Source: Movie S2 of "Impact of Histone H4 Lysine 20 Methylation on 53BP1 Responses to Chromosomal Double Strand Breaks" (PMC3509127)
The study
The authors use a multi-photon laser (780 nm) to damage DNA in a tiny volume of the nucleus of living mouse embryonic fibroblasts, film fluorescently tagged DNA damage response proteins, and test what chosen factors, including histone-modifying enzymes, do in the response.

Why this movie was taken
It is the control for an RNF8 (a ubiquitin ligase) knockdown experiment. The cell is a wild type mouse embryonic fibroblast treated with siRNA against luciferase (siLuc), a control siRNA. It expresses mCherry-F53BP1, a fragment of the repair protein 53BP1 containing its minimal localization domain; brightness (greyscale) shows where this fragment is. Single panel, widefield epifluorescence. Two images were taken before a five-second laser exposure, then filming continued for 30 min. The printed clock (min:sec) runs from -01:00 to 30:00, 63 frames, about 30 s apart. Scale bar 10 µm. A square outline is drawn on the images; the paper does not explain it, but it probably marks the targeted or measured region.

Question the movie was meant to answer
Does the distribution of mCherry-F53BP1 in the nucleus change after laser damage in a control cell, and if so where, when and how much?

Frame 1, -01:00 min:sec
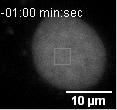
This fibroblast nucleus holds its mCherry-F53BP1 as a mobile reserve, not yet gathered at any break. The fragment fills the nucleus almost evenly, with no bright focus inside or outside the outlined square, and the surrounding cytoplasm is nearly dark, so the protein is efficiently kept in the nucleus. There is no sign of substantial pre-existing damage, although widefield blur could hide small or faint foci.

From other work, 53BP1 helps steer double-strand breaks toward end joining. A break activates ATM, which phosphorylates H2AX; MDC1 binds that mark and brings in RNF8, and RNF8 with RNF168 ubiquitinates chromatin around the break. The minimal domain of 53BP1 then docks by its tandem Tudor fold on H4K20me2, a mark already abundant in undamaged chromatin, helped by a neighbouring motif that reads ubiquitinated H2A and by self-association. Because the methyl mark is widespread, the even signal here suggests that methylation alone does not concentrate the fragment anywhere.

The laser will test whether local damage makes chromatin capture this pool. The luciferase siRNA should leave RNF8 intact, so this cell sets the normal timing and size of recruitment against which RNF8 loss is judged.

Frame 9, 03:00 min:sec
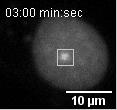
The damaged chromatin has begun to capture mCherry-F53BP1, but only after the free fragment has shown how mobile it is. At 00:00 the target is darker than before by about a third, with the loss fading toward the far side of the nucleus, so the laser has probably bleached fragment there. By 00:30 the dip has refilled to the level of its surroundings, and the whole nucleus is left about 13% dimmer, as expected if bleached and unbleached molecules mix within half a minute.

Capture lags behind this mixing. The target shows no clear enrichment at 00:30 or 01:00, a faint one at 01:30, an evident focus at 02:00 and a much brighter one by 03:00. Since fragment reaches the target within 30 s, the lag probably reflects the time chromatin needs to become a binding site, through H2AX phosphorylation, MDC1 and RNF8/RNF168 ubiquitination, none of which is visible here. In other cells hit with ions, 53BP1 likewise starts to accumulate after about 1.3 to 2.7 min, later than MDC1 after carbon ions (PMC3408406). A laser-induced glow or simple exposure of existing H4K20me2 should have appeared sooner.

The focus is compact, just under 2 µm across, with no comparable one elsewhere, so the response is confined to the target. After the step at the laser the nucleoplasm hardly dims further, so most fragment remains free.

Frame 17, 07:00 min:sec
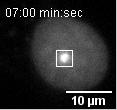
The damaged chromatin is in its main loading phase, capturing mCherry-F53BP1 faster than it releases it. The focus brightens steeply from 03:00 to about 05:00, when its centre is already at least three times as bright as the nucleoplasm and saturates the display. Its unsaturated flanks keep brightening to 07:00 at a lower rate, so loading does seem to slow but has not stopped.

Sustained growth over minutes fits binding sites still being made: RNF168 can bind the ubiquitin marks it helps create, so the signal probably amplifies itself once RNF8 has started it. The fragment lacks most of 53BP1, including its N-terminal ATM target sites and C-terminal BRCT repeats, so the minimal domain is enough for this accumulation.

The focus looks slightly lobed from about 04:00 to 05:30, perhaps because several break clusters load separately, and it fills in while staying about 2 µm wide. The modification therefore seems to intensify locally more than it spreads. The nucleoplasm dims by only about 2%, so binding sites, not fragment supply, probably limit recruitment.

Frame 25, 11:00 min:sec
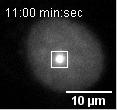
The damaged chromatin now holds its captured mCherry-F53BP1 and probably still gains some, but more slowly than in the first minutes of loading. The focus's brightest core fills out and looks rounder and slightly broader by 11:00. Because that core is saturated on the display, the broadening could be extra brightness rather than spread along chromatin, and a true plateau cannot be confirmed. From other work, 53BP1 at breaks keeps exchanging with the nucleoplasm, so a lasting focus probably means that binding sites are maintained while individual molecules come and go.

The whole nucleus drifts about 1 µm, and the focus moves with it, keeping its place relative to the nuclear edge. This fits fragment bound to chromatin that is held within the nucleus. The square moves too, so it probably tracks the damaged region for measurement. The nucleoplasm stays almost as bright as at 07:00 and no second focus forms, so a large free pool remains and capture is still local.

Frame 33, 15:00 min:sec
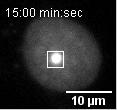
The damaged chromatin is still gaining mCherry-F53BP1 a quarter of an hour after the laser, so binding sites are probably still being made or retained faster than they are lost. The bright core of the focus widens gradually, with small fluctuations, from about 2.0 to 2.25 µm, and its unsaturated flanks brighten somewhat faster than they did between 07:00 and 11:00, so loading has not simply been levelling off. A brighter focus would look wider even if the modified domain stayed the same size; real spread of ubiquitination along flanking chromatin is possible but not shown.

The absence of visible decline argues that net disassembly has not begun. Laser damage is dense and often complex, so many breaks probably remain unrepaired, although ubiquitin marks could also outlast repair.

The nucleus drifts slightly again, by about 0.8 µm, and carries the focus with it. The nucleoplasm stays about as bright, so the reserve is not visibly exhausted, and with RNF8 expected to be intact, capture remains sustained and confined to one site.

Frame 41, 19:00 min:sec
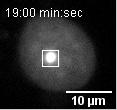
The damaged chromatin is still taking up mCherry-F53BP1, but much more slowly, so capture and release are coming closer to balance. The bright core of the focus goes only from about 2.25 to 2.3 µm between 15:00 and 19:00, a change similar to the flicker between neighbouring frames. Its unsaturated flanks, however, brighten steadily by a few percent, at roughly a quarter to a third of the rate of the previous four minutes, so a small net gain continues. This would fit RNF8/RNF168 ubiquitination being increasingly offset by deubiquitinases and by exchange of fragment with the nucleoplasm, though neither is visible here.

The small change in width argues against wide spread of binding sites along flanking chromatin. Net disassembly has not visibly begun, and the nucleoplasm is about as bright as before, so fragment supply is probably not what slows growth.

The nucleus drifts a further 1.2 µm, mostly between 16:30 and 19:00, and carries the focus along at nearly the same distance from its edges, again as expected for fragment held on chromatin.

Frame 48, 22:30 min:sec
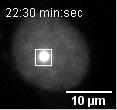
The damaged chromatin holds its mCherry-F53BP1 and still gains a little, so capture remains slightly ahead of release. The bright core of the focus edges up from about 2.3 to 2.4 µm and its unsaturated flanks brighten by a few percent, a trend small beside the changes in outline that come and go between neighbouring frames. The nuclear edge stays sharp over this interval, so defocus is an unlikely cause. With no net loss visible more than 20 minutes after the laser, the binding sites are probably being maintained, either because breaks remain unrepaired or because the ubiquitin marks outlast repair.

The nucleoplasm keeps most of its brightness and forms no second focus, so a free pool remains.

The nucleus moves about 1.5 µm, fairly steadily, and the focus travels with it at nearly the same distance from the nuclear edges. The cytoskeleton or cell migration could pull the nucleus along, but without a fixed reference, stage drift is equally possible.

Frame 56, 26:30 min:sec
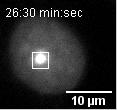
The damaged chromatin now keeps its mCherry-F53BP1 in an apparent steady state, with capture and release roughly matched 26 minutes after the laser. The slow gain seen up to 22:30 no longer shows: the bright core of the focus stays about 2.4 µm wide, its unsaturated flanks show no trend, and its edge becomes slightly rounder or more uneven from frame to frame without lasting change. The steady flanks argue against substantial loss, although the saturated core could hide a slow one.

The stable width gives no sign that the binding domain is spreading or shrinking. The nucleoplasm keeps the same brightness and gains no second focus, so there is no visible release of captured fragment into the free pool.

The nucleus drifts about another 1 µm, and the focus follows while keeping roughly its place relative to the nuclear edges. The focus sits a little off-centre in the square, but imperfect tracking by the square could explain that, so it is not evidence that the damaged chromatin moves within the nucleus.

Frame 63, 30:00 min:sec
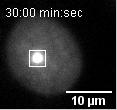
The damaged chromatin still retains its mCherry-F53BP1 when filming ends, and capture and release have looked roughly matched since about 22 to 23 minutes. The bright core of the focus remains about 2.4 to 2.5 µm wide and its unsaturated flanks vary without a trend, so no net disassembly is visible, though a slow loss at the saturated centre could be hidden. The nucleoplasm keeps a similar brightness and forms no second focus. The nucleus drifts about 0.7 µm more, and the focus moves with it, as expected for chromatin-bound fragment.

For this control cell, the fragment does redistribute: only at the target, faintly from 01:30 and plainly from 02:00, mostly over the next few minutes, then with a long slow rise, and persistently, while a large free pool remains. Because the focus saturates, only a lower limit can be read: its centre is at least three times as bright as the nucleoplasm. The delay and persistence fit RNF8/RNF168-made binding sites, but one control nucleus cannot show RNF8 dependence; that needs the knockdown cells.

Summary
53BP1 patrols the nucleus and collects where chromatin around a break is made able to bind it. From other work, its minimal domain reads widespread H4K20me2 together with break-induced H2A ubiquitination, which RNF8 and RNF168 write downstream of ATM, H2AX and MDC1. Before the laser, this fibroblast keeps mCherry-F53BP1 spread almost evenly through the nucleus. The laser probably bleaches fragment at the target, leaving a dip at 00:00 that refills by 00:30 as the mobile pool mixes; the whole nucleus ends about 13% dimmer. The target then shows a faint enrichment at 01:30 and a distinct focus by 02:00. The damaged chromatin loads it steeply until about 05:00, then more slowly, and the bright core widens from about 1.8 µm at 07:00 to 2.25 µm at 15:00. A slower gain continues to about 22 minutes, and the focus then holds at about 2.4 µm until 30:00, probably because capture and release balance. After the first minute the nucleoplasm dims only about 5% and keeps a large free pool. The nucleus drifts several micrometres and the focus travels with it.

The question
Yes, the distribution changes: mCherry-F53BP1 gathers at one site, inside the outlined square, and nowhere else visibly. The even nucleus at -01:00 is the baseline; the focus is plain at 02:00 to 03:00, strong by 07:00, larger by 15:00, and retained at 22:30 and 30:00. The movie answers where and when clearly for this cell. It answers how much only as a lower limit: the saturated centre is at least three times as bright as the nucleoplasm, and the square's interior averages about 1.1 times its surroundings before the laser and at least 2.6 times at the end. A second siLuc control movie from the same paper shows the same dip and a strong focus, starting at about 01:30. The companion siRNF8 movie shows a later, much weaker focus, about 1.3 times its surroundings at the end. That supports a role for RNF8, but each movie is a single cell, and this control alone cannot show it.

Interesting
First, visible capture lags the laser by about one and a half to two minutes, although fragment refills the target within 30 s. Supply is therefore not the cause of the lag; chromatin may first have to be ubiquitinated. The companion GFP-MDC1 movie fits, with a focus within 10 to 20 s of the laser, and other cells show similar 53BP1 delays (PMC3408406). I am confident of the lag, less so of its cause. Filming MDC1, RNF168 and F53BP1 together, with ATM inhibition, would test it.

Second, the focus stops growing visibly only after about 22 minutes, while much fragment remains free, suggesting that binding sites, not supply, set the limit. Confidence is moderate, because saturation and blur hide growth. Unsaturated imaging across expression levels, photobleaching recovery, and depletion of deubiquitinases or of TRIP12 and UBR5, which restrain RNF168 (PMC11997057), would test this.

Third, the focus keeps roughly its place in the nucleus while both move nearly 6 µm between 07:00 and 30:00. Damaged chromatin therefore seems constrained on the micrometre scale; finer motion or nuclear rotation is unresolved. Confidence is fairly high for the shared movement, low for its cause. Tracking the focus against labelled chromatin landmarks and a fixed substrate bead would separate chromatin motion, nuclear migration and stage drift.

